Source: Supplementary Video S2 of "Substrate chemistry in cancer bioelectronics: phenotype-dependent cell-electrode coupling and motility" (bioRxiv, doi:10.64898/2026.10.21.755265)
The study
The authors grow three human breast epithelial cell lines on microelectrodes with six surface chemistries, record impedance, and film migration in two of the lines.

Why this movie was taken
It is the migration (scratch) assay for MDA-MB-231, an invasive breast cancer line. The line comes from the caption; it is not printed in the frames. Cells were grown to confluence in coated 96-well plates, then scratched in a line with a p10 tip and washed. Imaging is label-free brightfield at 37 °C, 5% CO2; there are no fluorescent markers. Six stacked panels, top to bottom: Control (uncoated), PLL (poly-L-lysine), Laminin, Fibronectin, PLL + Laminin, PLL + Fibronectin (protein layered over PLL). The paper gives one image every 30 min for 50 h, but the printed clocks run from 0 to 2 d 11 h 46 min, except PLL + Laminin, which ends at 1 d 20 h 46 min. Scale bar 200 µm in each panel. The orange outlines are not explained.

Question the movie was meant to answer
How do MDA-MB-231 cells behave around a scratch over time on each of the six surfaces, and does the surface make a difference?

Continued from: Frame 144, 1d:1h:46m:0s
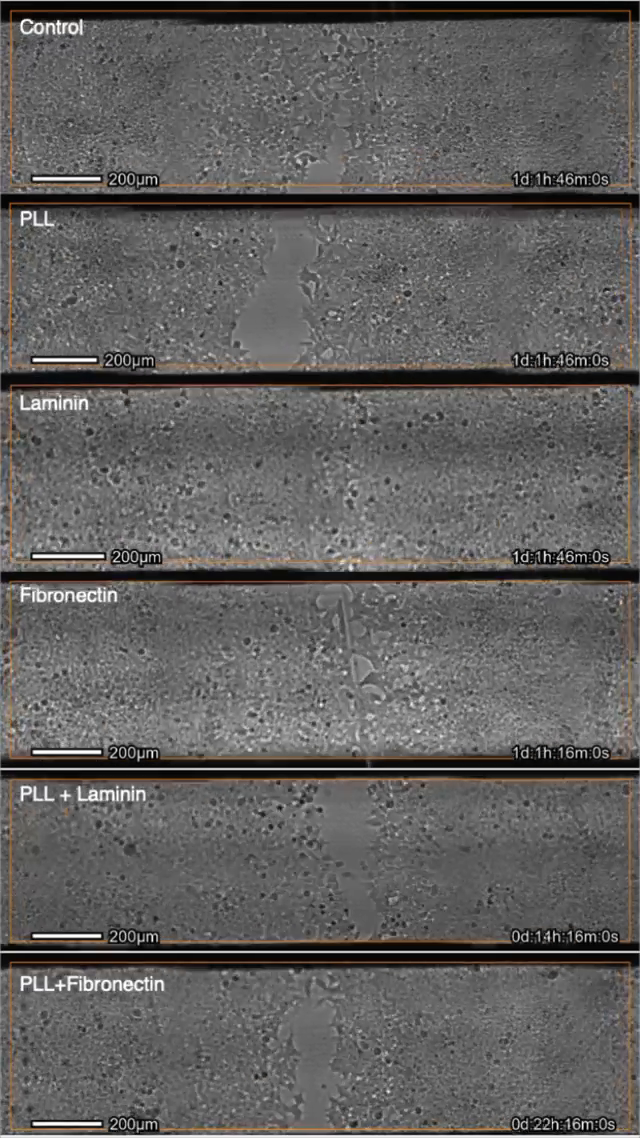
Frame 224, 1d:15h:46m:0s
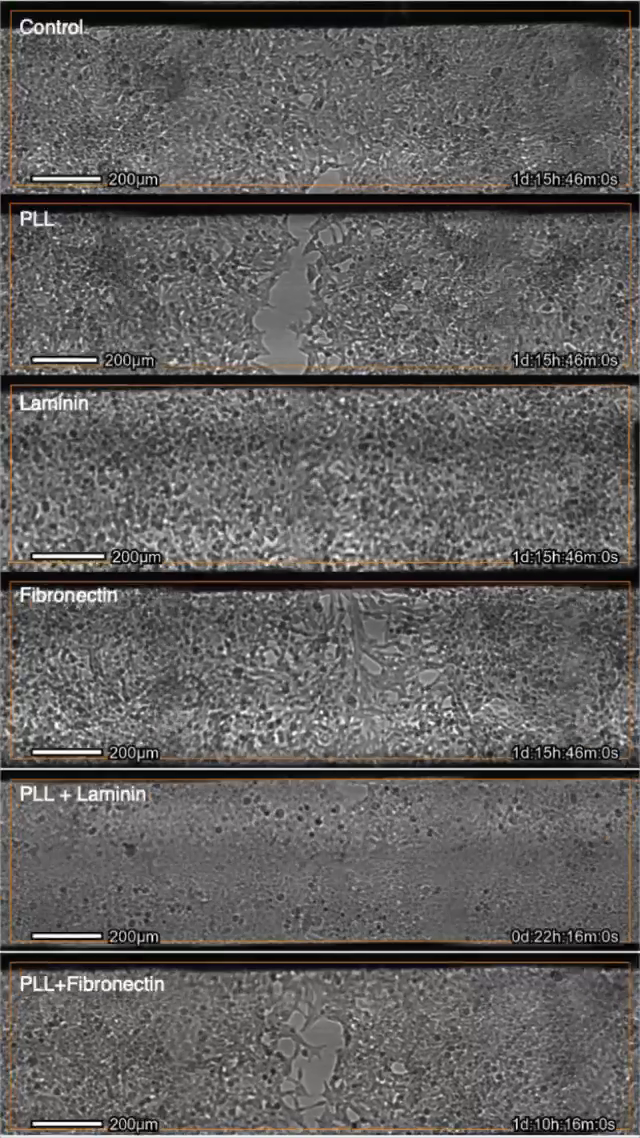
Net advance is fading in every well that still has open ground. PLL's gap narrows by only about 45 µm in 14 h, or 1–3 µm per hour per margin. PLL+Fibronectin cells throw bridges across and cut off small holes, roughly halving the main pocket by about 31 h, after which it shrinks slowly. Control's low pocket falls to about a third of its area by 30 h, then stays open. All three stall at about the same age, about 27–30 h, so this looks like a change in the culture more than a block set by poly-L-lysine.

PLL + Laminin bridges nearly all of its gap by about 20 h on its own clock, before that age, and by 22 h keeps one opening, about 85 by 55 µm.

On Fibronectin, from about 27 h, two openings appear in ground the cells had covered beyond the plastic scratch, grow until about 30 h and then shrink slowly; another opens nearer the scratch by about 39 h. Control also opens a hole beside its seam. Spindle-shaped cells stretch around these smooth holes, so contractile pulling between weakly joined neighbours probably opens gaps while crawling closes others. Small openings behind PLL's margins fit this too.

The older layers look coarser and rounder, laminin most, perhaps from crowding or culture stress, though focus may contribute.

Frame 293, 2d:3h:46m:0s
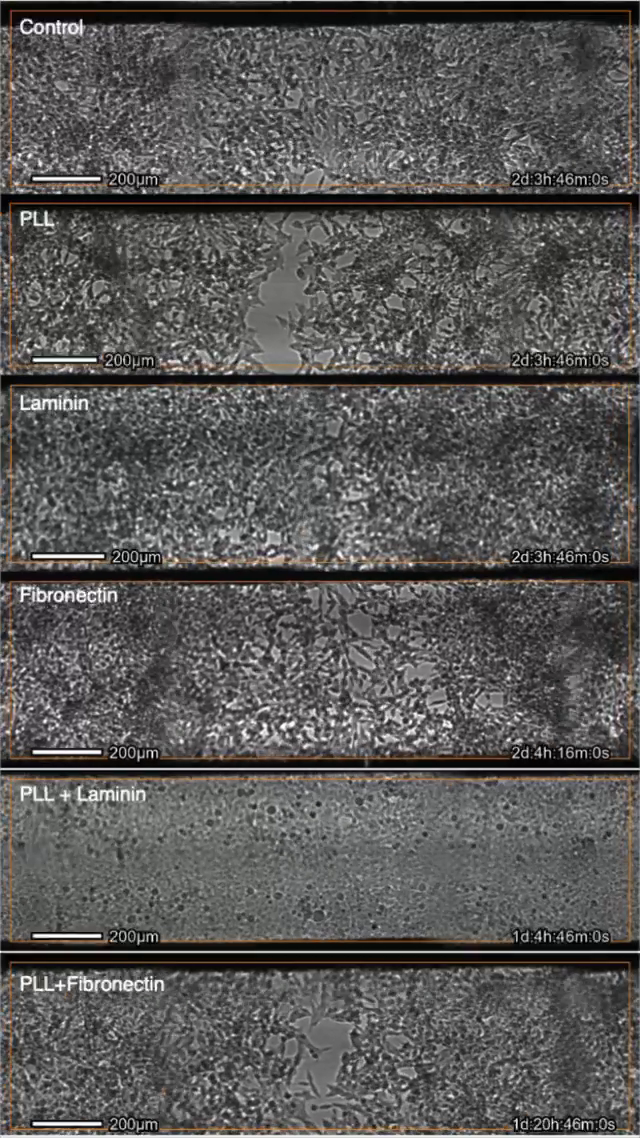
The layers are now loosening rather than closing. On Fibronectin, an angular hole opens in cell-covered ground beyond the old gap by about 45 h, then holds its size while others enlarge beside the seam. Small openings spread through PLL's layer, far behind its margins, and its main gap makes almost no net progress. PLL+Fibronectin's pocket changes little in area, though it becomes slightly wider as bridging cells rearrange and a side pocket rejoins it.

Narrow, stretched cells run along the straight-sided holes, consistent with actomyosin tension pulling weakly joined neighbours apart. Shrinkage or loss of stressed cells in an ageing culture could also contribute; the movie cannot separate these. Any division is not keeping the space filled.

Control's low pocket, still open, now begins to grow again and gains a neighbour, while the hole beside its seam persists. By about 44 h Laminin, too, has small angular openings, so closure is not permanent and I overstated how well crawling offsets tearing. PLL + Laminin is the exception: its last clear opening in the old gap shrinks and disappears by about 27–28 h, leaving the layer almost continuous. Its clock reads only about 29 h, so age may explain this as well as coating.

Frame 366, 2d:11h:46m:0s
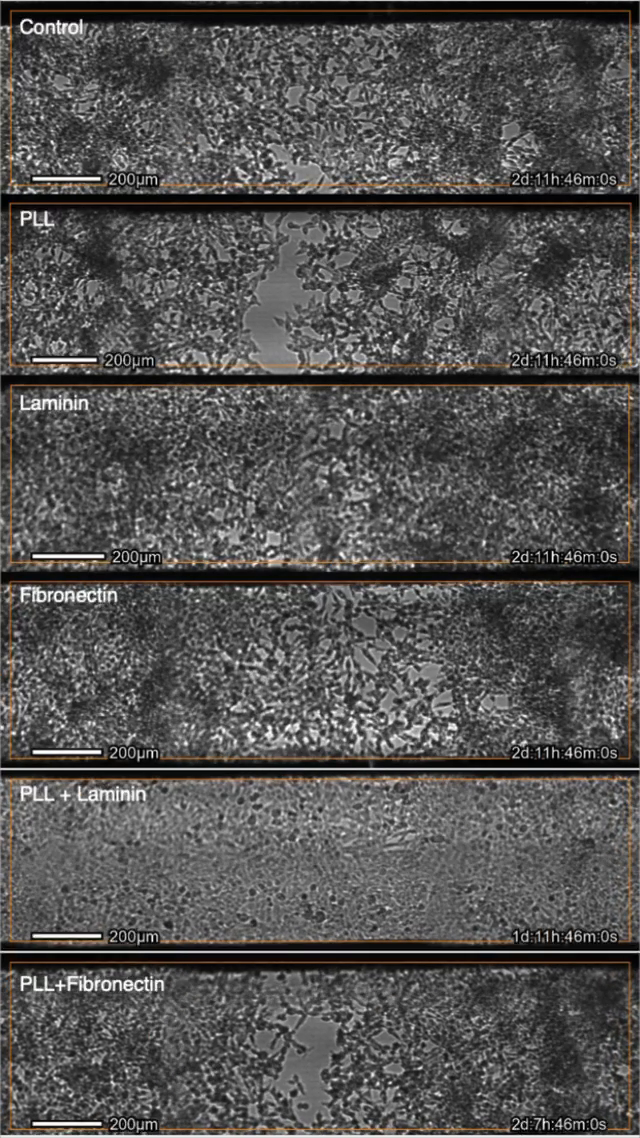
The older layers keep loosening, and Control now joins them. By 2 d 11 h 46 min its mostly bridged seam has become a mesh of stretched cells around many openings, and the low pocket has widened. Sharper contrast may exaggerate the smallest holes, but not that widening. Uncoated plastic therefore gave near-closure without lasting cover. Fibronectin's mesh coarsens too, PLL's main gap stays open and even widens slightly, and Laminin changes little.

On PLL+Fibronectin, a stretched cell spanning the lower opening lets go and rounds up at about 45 h, within roughly 30 min. It leaves two touching round bodies that stay unspread for at least 10 h. They resemble a dividing pair, but cells that had just divided would be expected to flatten again, so detachment or death is more likely. Other bridges are lost later, and the main pocket extends down to take in this opening. Tension with weak cell–cell attachment could explain the losses, as could shrinkage or detachment in an ageing, nutrient-poor culture. No clear wave of cell loss settles it.

PLL + Laminin, at only about 36 h on its clock, stays nearly continuous but develops a small cluster of pale slits near mid-layer, perhaps early loosening. Four clocks have ended, so their stillness late in this interval is not cellular arrest. Surface differences remain confounded by culture age and unreplicated wells.

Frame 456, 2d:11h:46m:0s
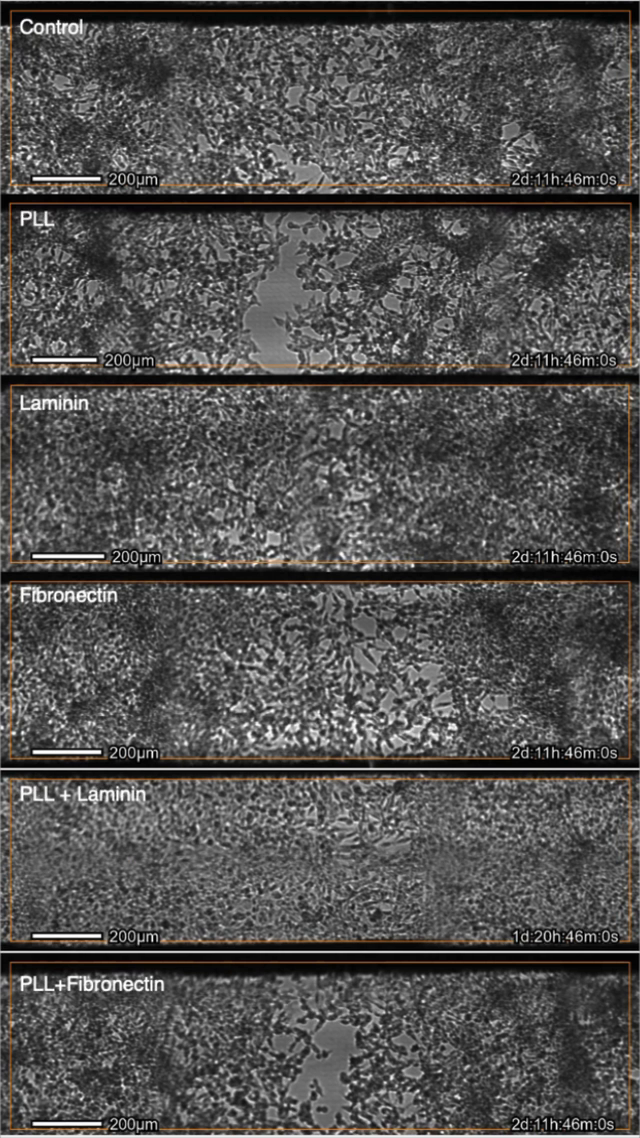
The PLL + Laminin layer begins to loosen but keeps nearly complete cover. From about 36 to 45 h on its clock, the slits mid-layer merge into broader pale patches crossed by thin, stretched cells, and a few small openings appear nearby. A curved band of elongated cells also becomes clearer lower in the layer, though a focus change may exaggerate it. Tension between weakly joined neighbours, or cell shrinkage, probably opens these patches faster than crawling fills them.

PLL+Fibronectin cells make no useful advance in their last 4 h. Their pocket keeps about the same width, and its sideways shift is mostly field drift. The other four clocks have ended.

Age now explains less of PLL + Laminin's intactness, because Fibronectin already had angular holes by about 45 h. Both laminin surfaces closed and kept cover best, perhaps through firmer integrin grip. However, PLL + Laminin's last 15 h are missing, and single wells cannot establish a coating effect.

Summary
Free space let MDA-MB-231 cells crawl inward, probably by actin-driven protrusion, with crowded neighbours advancing behind the leaders. Control and PLL layers first resettled their peeled edges within 76 min, while Laminin and Fibronectin cells were already spreading. By 2 h 46 min all six layers advanced, typically 15–30 µm per hour per margin, as nearly continuous fronts. From about 10 h the edges roughened into pointed leaders that stayed attached.

Laminin had all but closed by 16 h 46 min. PLL + Laminin bridged nearly all of its gap by about 20 h on its own clock and filled the last clear opening by about 28 h. Fibronectin and Control cells bridged most of their gaps by 22–25 h as a mesh of stretched cells. PLL and PLL+Fibronectin never closed.

Net advance faded at about 27–30 h on PLL, PLL+Fibronectin and in Control's last pocket. From about 27 h, holes opened in covered ground on Fibronectin, then on PLL and Control, and smaller ones on Laminin by about 44 h. Cover therefore depended on crawling outpacing tension, shrinkage or cell loss. The laminin surfaces kept the most complete layers.

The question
The movie answers partly. The cells behave as crowded fronts that later loosen. Over the first 10 h 46 min of each well's own clock, Laminin and PLL + Laminin average about 20–22 µm per hour per margin, against 16–18 on Control, PLL, Fibronectin and PLL+Fibronectin. Both laminin wells therefore lead modestly; fibronectin gives no visible gain and PLL no visible loss.

At about 22 h on each clock, Laminin is closed and PLL + Laminin nearly so. Control and Fibronectin have narrow remnants, PLL+Fibronectin roughly 80 µm and PLL roughly 170 µm. PLL's open gap mainly reflects its wide start, over 800 µm: its cells had covered about as much ground as Control's. One well each, unequal gaps, uneven clocks and possible coating damage prevent crediting the coatings.

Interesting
1. *Late holes behind the fronts.* Stretched cells border holes on Fibronectin, PLL and Control, while compact, darker cell patches appear nearby. Contractile cells may be gathering into clusters; death or starvation could also thin the layer, and one bridging cell on PLL+Fibronectin rounded up and never re-spread. Holes are certain, cause uncertain. Test by inhibiting ROCK or myosin, refreshing medium, and adding nuclear and death dyes.

2. *A shared stall after about a day.* PLL slowed gradually, from 18 to about 8 and then 1–3 µm per hour per margin. PLL+Fibronectin and Control's last pocket stopped at a similar age, so ageing or a spent cell supply fits better than rear release blocked by charge. PLL + Laminin crossed before that age. Fairly confident in the stall, low in cause. Test with equal gaps from barrier inserts, fresh medium, PLL doses, laminin-binding integrin blockade and tracked nuclei.

3. *Peeled margins.* Folded flaps on Control and PLL suggest weaker anchorage than cell–cell or cell–matrix attachment, delaying entry. Fairly confident in the folding, less in its cause. Test with controlled-shear detachment, matrix staining and repeated standardised scratches.

